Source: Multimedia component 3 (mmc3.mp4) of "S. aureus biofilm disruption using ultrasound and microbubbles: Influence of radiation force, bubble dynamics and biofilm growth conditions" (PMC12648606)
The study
The authors grow S. aureus SH1000 biofilms in microfluidic channels, add lipid-shelled, perfluorobutane-filled microbubbles, apply focused 1.1 MHz ultrasound at peak negative pressures of 360 or 2500 kPa, and examine the biofilm and the bubbles.

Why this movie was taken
It is part of the high-speed imaging of bubbles on the chip during ultrasound. It is transmitted-light brightfield, a single panel with no fluorescent marker. Bubbles average about 1 µm and the small ones appear as a fine background speckle; a minority exceed 10 µm and appear as dark rings with bright centres. Ultrasound comes from above (1 kHz pulse repetition, 1% duty cycle, 5 s exposure). From the field size (about 870 µm) and frames, this is most likely the 360 kPa view at the edge of the ultrasound focal region; the file caption does not state this, nor whether biofilm is present. The red clock is in seconds, starting at −0.20 s; zero is presumably ultrasound onset. Scale bar 100 µm.

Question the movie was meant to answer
How, if at all, do bubbles of different sizes respond to ultrasound at this pressure, where and when?

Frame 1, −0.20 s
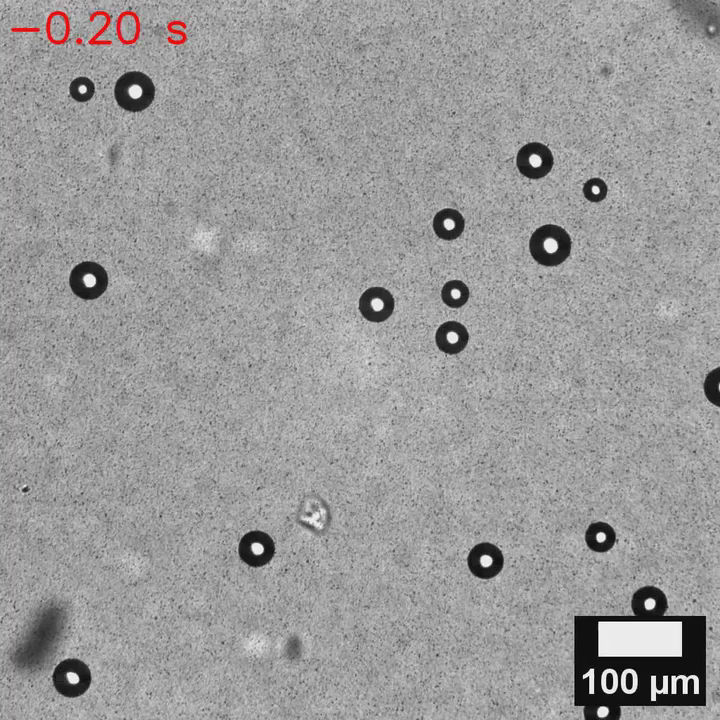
The system is a suspension of lipid-shelled perfluorobutane microbubbles in a microfluidic channel made for growing *S. aureus* biofilm. Each bubble is a compressible gas core, and its lipid monolayer lowers surface tension and slows gas loss. In a sound field, bubbles generally expand and shrink with each pressure cycle, and that oscillation can drive local flow, shear, translation, mutual attraction or collapse, any of which could disturb nearby biofilm. Size should matter: a free bubble resonant at 1.1 MHz would be about 6 µm across, so the micron-scale majority lies below resonance and the large minority far above it. The experiment asks which bubbles respond, and where.

Before the presumed ultrasound onset, the population appears dispersed. Small bubbles probably make up most of the fine, nearly even speckle, although bacteria of similar size could not be told apart from them here. About sixteen large bubbles, roughly 30–50 µm wide, refract light into dark rings with bright centres; they are round and separate, even in the loose group at the centre of the close-up. Their shared sharp focus suggests they lie in one plane, perhaps floated against the channel ceiling. No biofilm is identifiable, and one frame cannot show whether the fluid is still.

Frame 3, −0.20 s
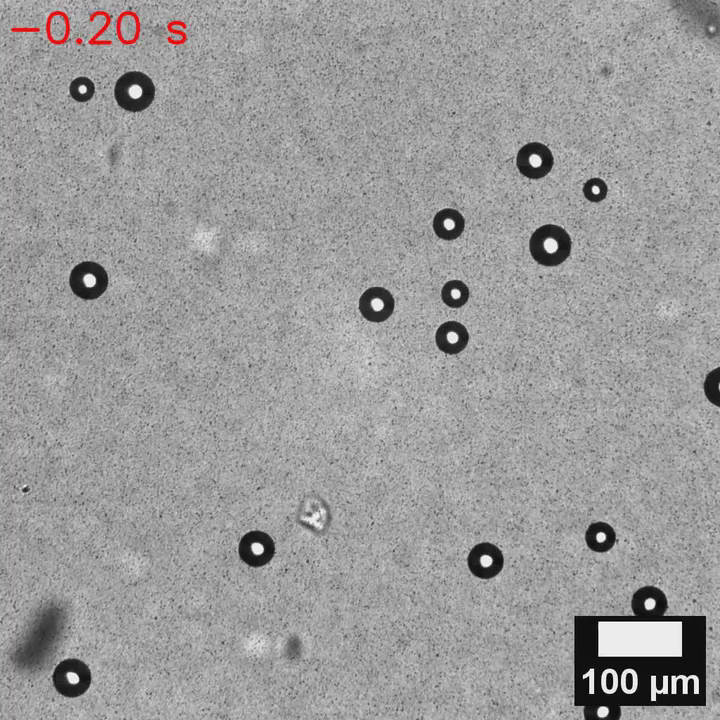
The bubble suspension did not visibly change. The clock still reads −0.20 s, so probably no more than about 10 ms passed, before the presumed ultrasound onset. Every large bubble keeps its position, diameter and round outline, and the fine speckle around them shows no collective drift, clustering or loss.

That is expected for undriven bubbles: over 10 ms, Brownian motion would carry a 1 µm bubble only about 0.1 µm, too little to see here, and gas dissolving through a lipid shell would also be too slow to show. The stillness argues against fast flow through the channel, but drift slower than roughly 100 µm/s could still escape notice over so short an interval. It therefore serves as a baseline: any later jump, growth or gathering of bubbles within a few frames would stand out against it.

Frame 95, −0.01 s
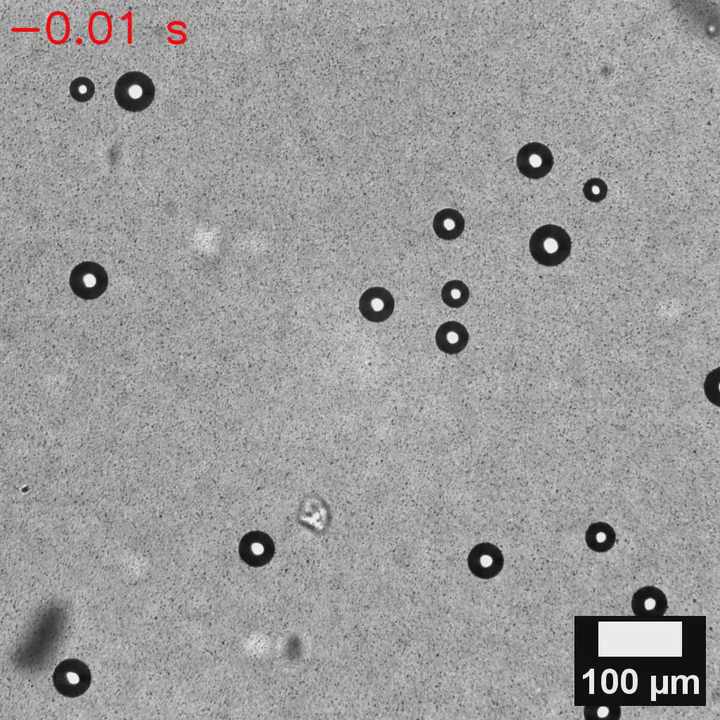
The bubble suspension stays at rest up to the last moment before the presumed ultrasound onset: no large bubble moves, changes diameter or nears a neighbour, and the fine speckle shows no collective drift or clearing. Over this roughly 0.19 s, a shift of about 1 µm should be near the limit of detection, which tightens the earlier drift limit from about 100 µm/s to roughly 5 µm/s and makes the fluid near this plane effectively still.

The unchanged focus also supports the idea that the large bubbles rest against the channel ceiling. A free 40 µm gas bubble in water should rise at nearly 1 mm/s, or more than 100 µm over this interval, and would probably blur. Micron-scale bubbles should rise only about 0.5 µm/s, so they can remain suspended. If so, the large bubbles begin next to a wall, which would damp their motion, while most small ones are probably freer to respond.

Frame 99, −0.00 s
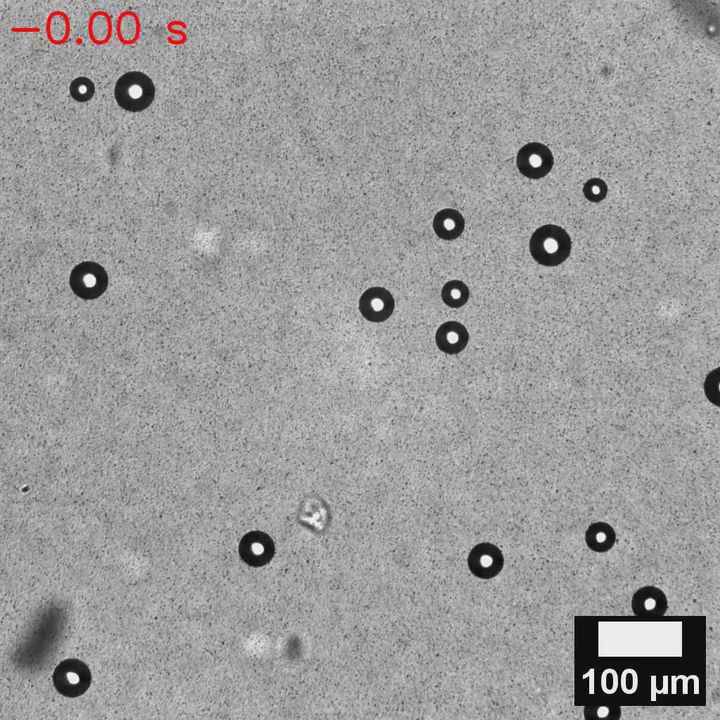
The bubble suspension remains at rest: over these few milliseconds no large bubble shifts, changes diameter or loses its round outline, and the fine speckle neither streams nor gathers. The clock's minus sign places this within about 5 ms before the presumed onset, so the stillness is most simply that of undriven bubbles and says nothing yet about whether they respond to 360 kPa.

What a response could look like here is limited by timing. At a 1 kHz repetition rate and 1% duty cycle, each pulse should last about 10 µs, roughly 11 pressure cycles, followed by nearly 1 ms of silence. About 96 frames in 0.19 s suggests one frame every 2 ms or so, if none are skipped, so each interval would span about two pulses. The movie therefore cannot resolve individual oscillations; it can show their accumulated results, such as net translation, clustering, fusion or lasting size change.

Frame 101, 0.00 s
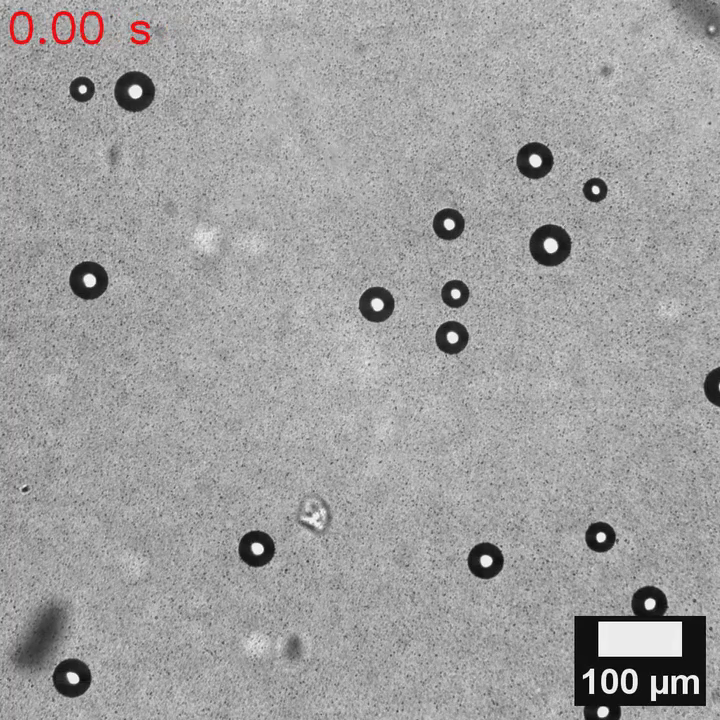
The small bubbles appear to be the first to respond. Within a few milliseconds the fine speckle thins locally and the field there brightens, most clearly above and to the left of the central large-bubble group, while every large bubble keeps its position, diameter and round outline. The clock has just reached zero, so this fits the first one or few pulses and supports zero as ultrasound onset.

Roughly a tenth of the distinct dots in the clearing region fade, whereas fewer do so among the grouped large bubbles. The dots that remain keep their places, so this is loss of contrast rather than sideways rearrangement. Each 10 µs pulse probably makes the small bubbles oscillate hard enough to rupture shells or drive out gas; displacement in depth could also hide some, and one frame cannot separate these. Brownian motion is too slow, and bulk flow should have carried any unattached bubbles along. The stillness of the large ones fits driving far above resonance, greater drag and probable contact with the ceiling. No clusters are clear yet.

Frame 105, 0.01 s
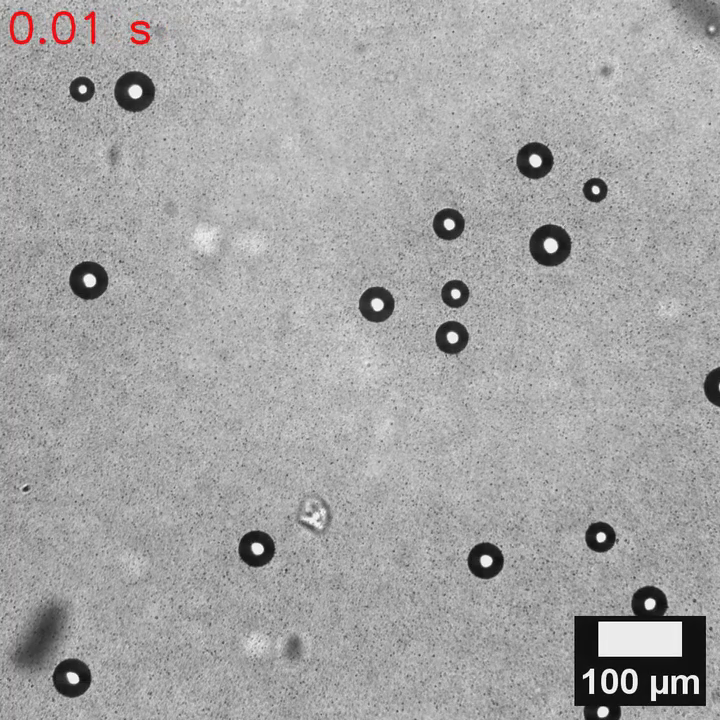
The small-bubble population keeps thinning over these roughly 8 ms, and the loss is patchy. Above and to the left of the central large-bubble group, the speckle becomes sparser step by step, leaving isolated dark dots on a brighter background, while it stays dense around that group and toward the lower field.

About eight pulses would supply only some 80 µs of sound, so each pulse probably removes a fraction of the bubbles. The brightening favours shell disruption and gas loss, because bubbles pushed out of focus would still scatter light; fusion could also contribute. The patchiness may reflect uneven pressure near the focal edge, or large bubbles altering the sound field around them.

A second response begins here: small bubbles lying about 10–45 µm from a large bubble start to move away from it, at roughly 20 µm/s on average. The shift is too small to follow by eye but is absent before onset. Repulsion is what linear theory predicts between bubbles driven above and below resonance, which pulsate out of step, so the large bubbles are probably pulsating too, although they neither move nor change size.

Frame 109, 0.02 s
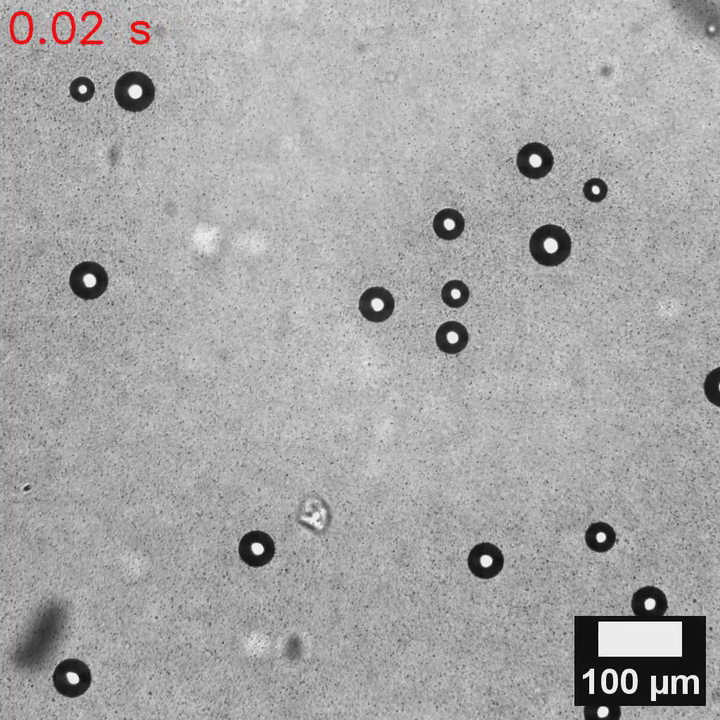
The small bubbles keep being depleted with each pulse, and the loss now extends beyond where it began. Over these roughly 8 ms the cleared zone beside the central large-bubble group becomes smoother and brighter, with scattered, distinct dots left, and the speckle thins below the group too. Dense speckle persists among the grouped large bubbles and toward the left margin. About 16 pulses, some 160 µs of sound, have probably been delivered since onset.

The spared zone suggests shielding: bubbles far above resonance scatter out of phase with the sound, lowering pressure nearby, so small neighbours may be driven less hard. This is a guess, and uneven starting density could contribute. The small bubbles near large ones continue to move away from them at a little under 20 µm/s, so attraction toward the large bubbles cannot explain the dense speckle there. Instead, small bubbles inside the group may be pushed from several sides at once and have no easy way out. The remaining dots could be survivors or products of fusion; no merger can be followed. The large bubbles still neither move nor change size.

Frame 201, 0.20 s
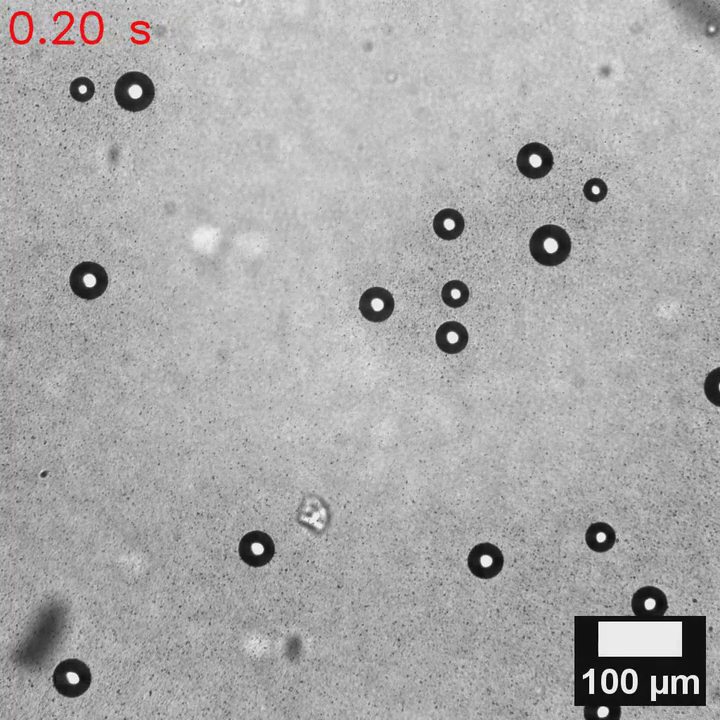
Small bubbles are still being depleted, but each pulse now removes far fewer than at onset. Over roughly 180 more pulses, about ten times as many as before, the cleared zone mainly becomes smoother and extends farther across the upper and middle field. The easily driven bubbles have probably already gone. Speckle survives close to the large bubbles inside the cleared zone, which strengthens the shielding idea, and toward the left and lower margins, where pressure may be lower.

Many survivors are moving. Around every large bubble, the mobile small bubbles travel outward, on average about 10 µm/s and slowing, while others stay fixed, probably held at a wall. Their outward paths fit repulsion between bubbles pulsating out of step, though flow streaming from the large bubbles could look similar. From the left margin, the lower field and the right, mobile dots also drift inward toward the cleared middle.

One intermediate dark particle near the left margin, several microns across, travels about 26 µm the same way at nearly 145 µm/s, several times faster than its small neighbours. If it is a bubble, it may be near resonance, and radiation force could be driving it. The large bubbles remain fixed and unchanged in size.

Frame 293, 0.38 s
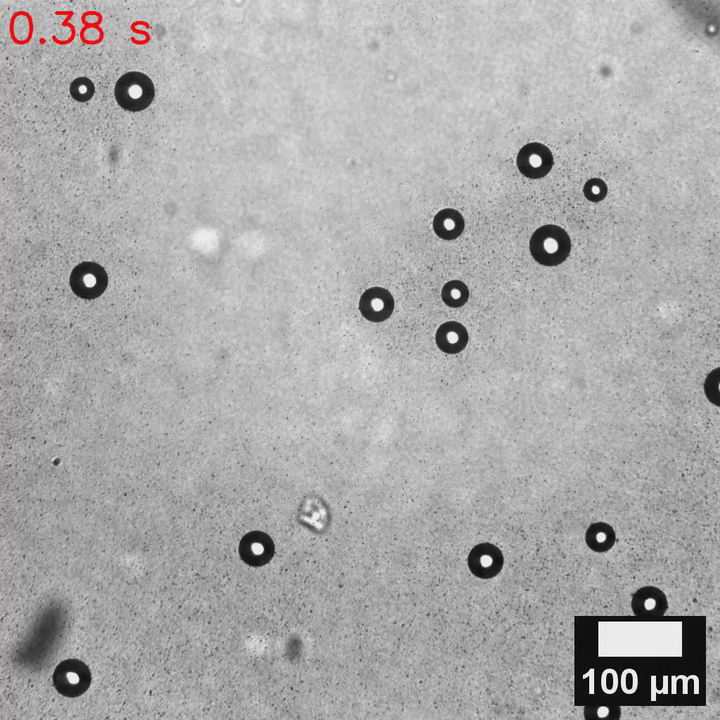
Small-bubble depletion has nearly levelled off. About 180 further pulses, only some 1.8 ms of actual sound, smooth the cleared zone slightly but barely extend it. Dense speckle persists among the grouped large bubbles and toward the left and lower margins. If every small bubble were equally vulnerable to each pulse, those areas should have kept emptying. The pattern instead suggests a local pressure threshold, with low pressure or shielding protecting survivors. Mobile small bubbles still move away from the large ones, but more slowly, at about 8 µm/s.

The intermediate particle continues toward the cleared zone, covering about 21 µm at roughly 115 µm/s, slightly slower than before, or about 0.11 µm per pulse. Its optical appearance also changes, so it may be shifting in depth or turning. Because the beam comes from above, this sideways travel needs a lateral pressure gradient, scattered sound or local streaming. In standing-wave chips, bubbles below resonance move toward pressure maxima [PMC6187510], which fits if the cleared zone is where pressure peaks. Mobile dots beside it drift in the same direction at only about 20 µm/s. The large bubbles remain fixed and unchanged in size.

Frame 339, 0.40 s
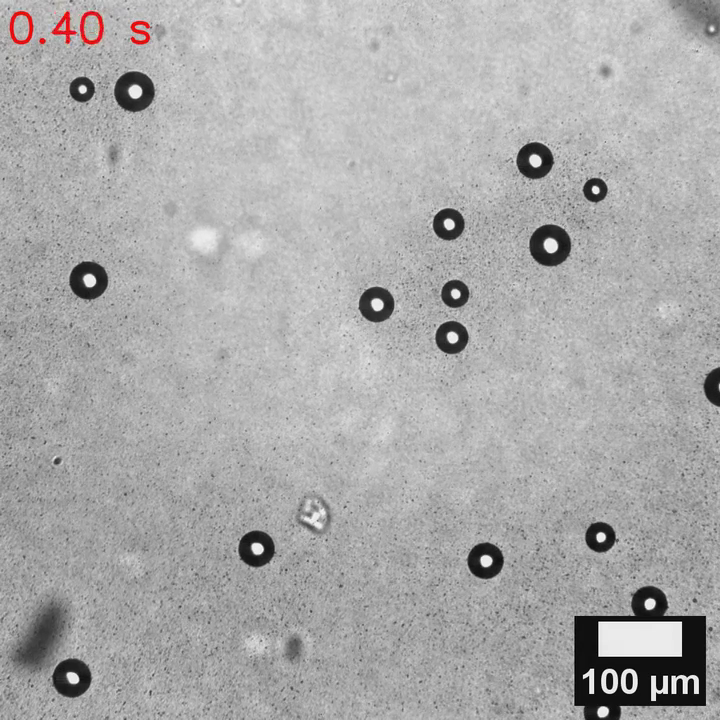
The suspension has nearly settled: about 20 more pulses produce no clear further loss of small bubbles. The border between the cleared zone and the surviving speckle stays put, and speckle among the grouped large bubbles persists, consistent with a pressure threshold, although so short an interval is a weak test. Mobile small bubbles still creep away from the large ones, at some 7 µm/s.

The intermediate particle still moves toward the cleared zone, by roughly 2 µm, or about 0.1 µm per pulse. Playback continues to 0.46 s before the clock jumps back to about 0.39–0.40 s, so its apparent backward step is a replay, not reversed force. Over that longer stretch it covers about 7 µm at roughly 90 µm/s, so it is slowing. A weakening lateral pressure gradient, gas loss or drag near a wall could explain this. Mobile dots near it drift the same way but several times more slowly, and others beside them do not move at all. Shared direction with a size-dependent speed fits radiation force better than a flow carrying everything, although differences in depth could mislead. The large bubbles remain fixed and unchanged in size.

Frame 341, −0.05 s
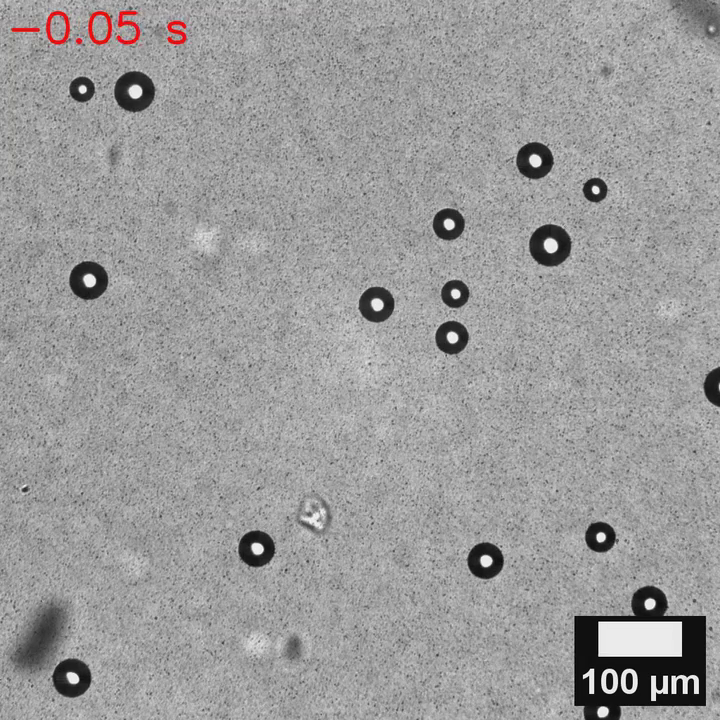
The small bubbles have not come back. The clock has returned to −0.05 s, so this is a replay of the resting suspension before presumed ultrasound onset, and it gives a direct before-and-after comparison. The speckle starts out nearly even, as dense in the region that later clears as among the grouped large bubbles. Uneven starting density, which I had offered as a contributor, therefore looks unlikely; locally varying pressure or shielding remains the better guess.

After roughly 400 pulses, about 4 ms of sound, the out-of-focus bright patches in the cleared region show more strongly. Scatterers have probably been lost through the depth of the fluid, which favours gas loss or fusion over bubbles simply being pushed out of focus.

The intermediate particle is back at its starting point, about 50 µm from its place at 0.40 s, confirming net travel toward the cleared zone. The large bubbles match in position and diameter, so they show no lasting response.

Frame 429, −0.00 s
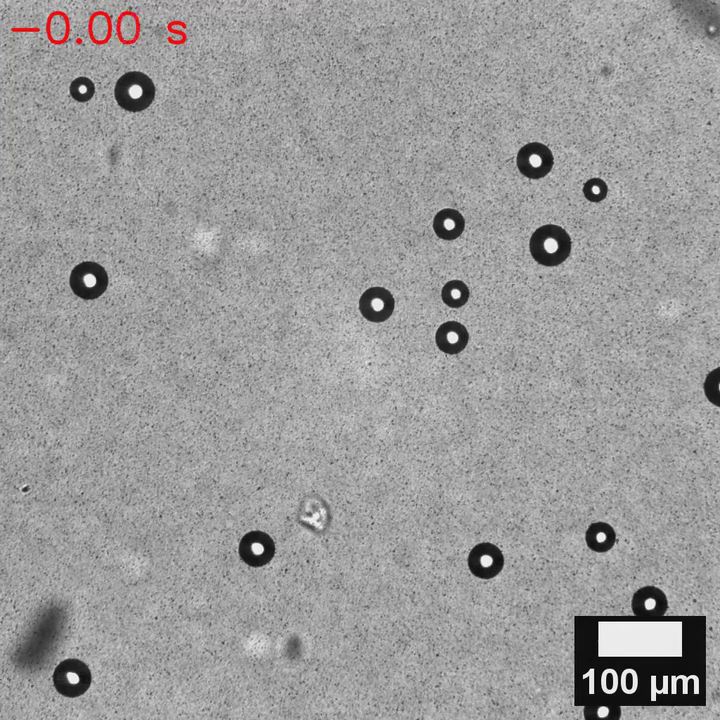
The suspension stays at rest: the clock jumps back once more to about −0.20 s and runs up to just before the presumed ultrasound onset, and no bubble population changes. The fine speckle keeps its density and even spread, including where it later clears, and every large bubble holds its position and diameter. This is the same undriven recording replayed, not recovery or an independent repeat.

It provides a control for both kinds of motion. Small bubbles near the large ones show no outward movement here, to within a fraction of a micron per second, so their later retreat is not Brownian motion or flow already under way. The intermediate particle near the left margin stays put for almost 0.2 s, whereas at its later speed of about 150 µm/s it would have moved nearly 30 µm. Its travel is therefore not a continuation of drift or buoyant rise, and was most likely started by the sound. Whether radiation force or local streaming carried it remains open, because rest cannot separate them.

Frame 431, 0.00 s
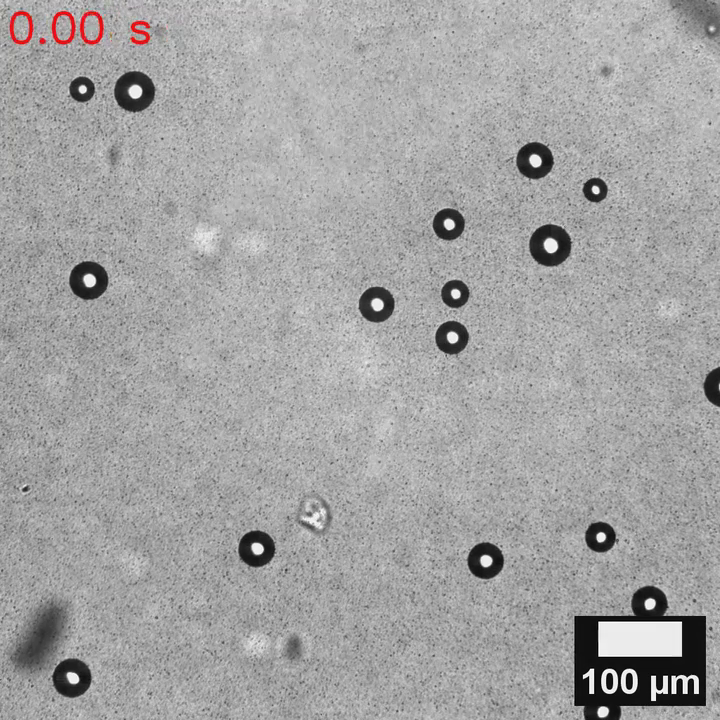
Small bubbles begin to be lost as the clock again crosses zero. This is the same recording replayed, so it is not a second experiment, but the thinning returns in the same places, above and to the left of the central large-bubble group, which makes a chance compression effect unlikely.

The spatial pattern is present after only the first few pulses: speckle thins to scattered dots there, yet stays denser among the grouped large bubbles. Slow transport by streaming would have had little time to build this, so uneven pressure or shielding remains the better guess. Two out-of-focus bright patches left of the group also stand out more clearly at once, suggesting that scatterers are lost through the depth early, probably by gas loss or fusion.

The large bubbles neither move nor change size. The intermediate particle shows no clear shift, as expected if each pulse moves it only about 0.15 µm.

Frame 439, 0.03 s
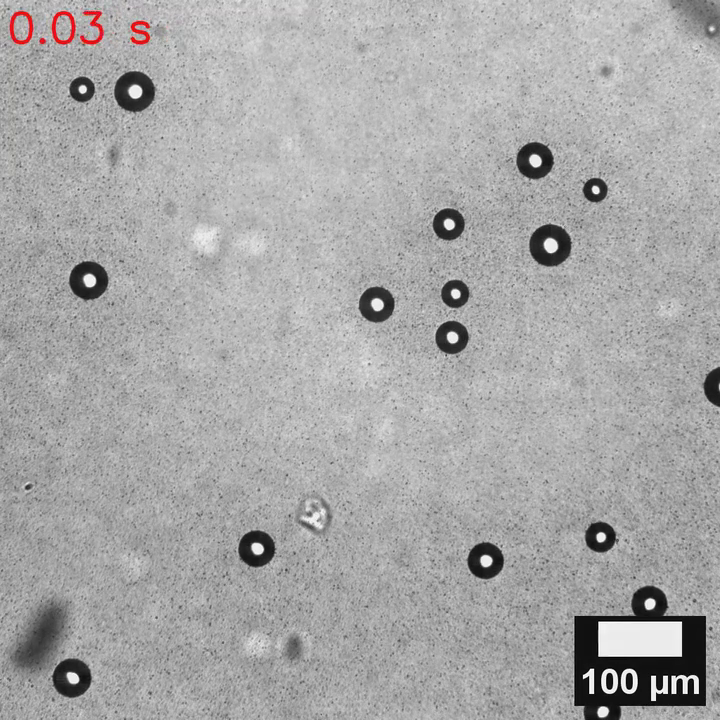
Small bubbles continue to be lost over roughly the first 30 pulses, and the loss spreads gradually. Speckle thins step by step above and to the left of the central large-bubble group, then more widely below it, leaving distinct scattered dots, while finer speckle persists among the grouped bubbles. Because this is a replay, it refines the timing but adds no independent evidence. Loss spread over many pulses suggests that bubbles differ in vulnerability or weaken cumulatively, perhaps by shedding lipid and gas; the dots could be survivors or fusion products.

The retreat of small bubbles from large ones is also fastest at this stage, averaging about 17 µm/s, so it starts with the sound instead of building up slowly. The intermediate particle near the left margin has already moved about 4 µm toward the cleared zone, roughly 140 µm/s or 0.14 µm per pulse. It was still before onset, so its start is prompt as well. That favours direct radiation force for both motions, though local streaming could also develop within tens of milliseconds. The large bubbles remain fixed and unchanged in size.

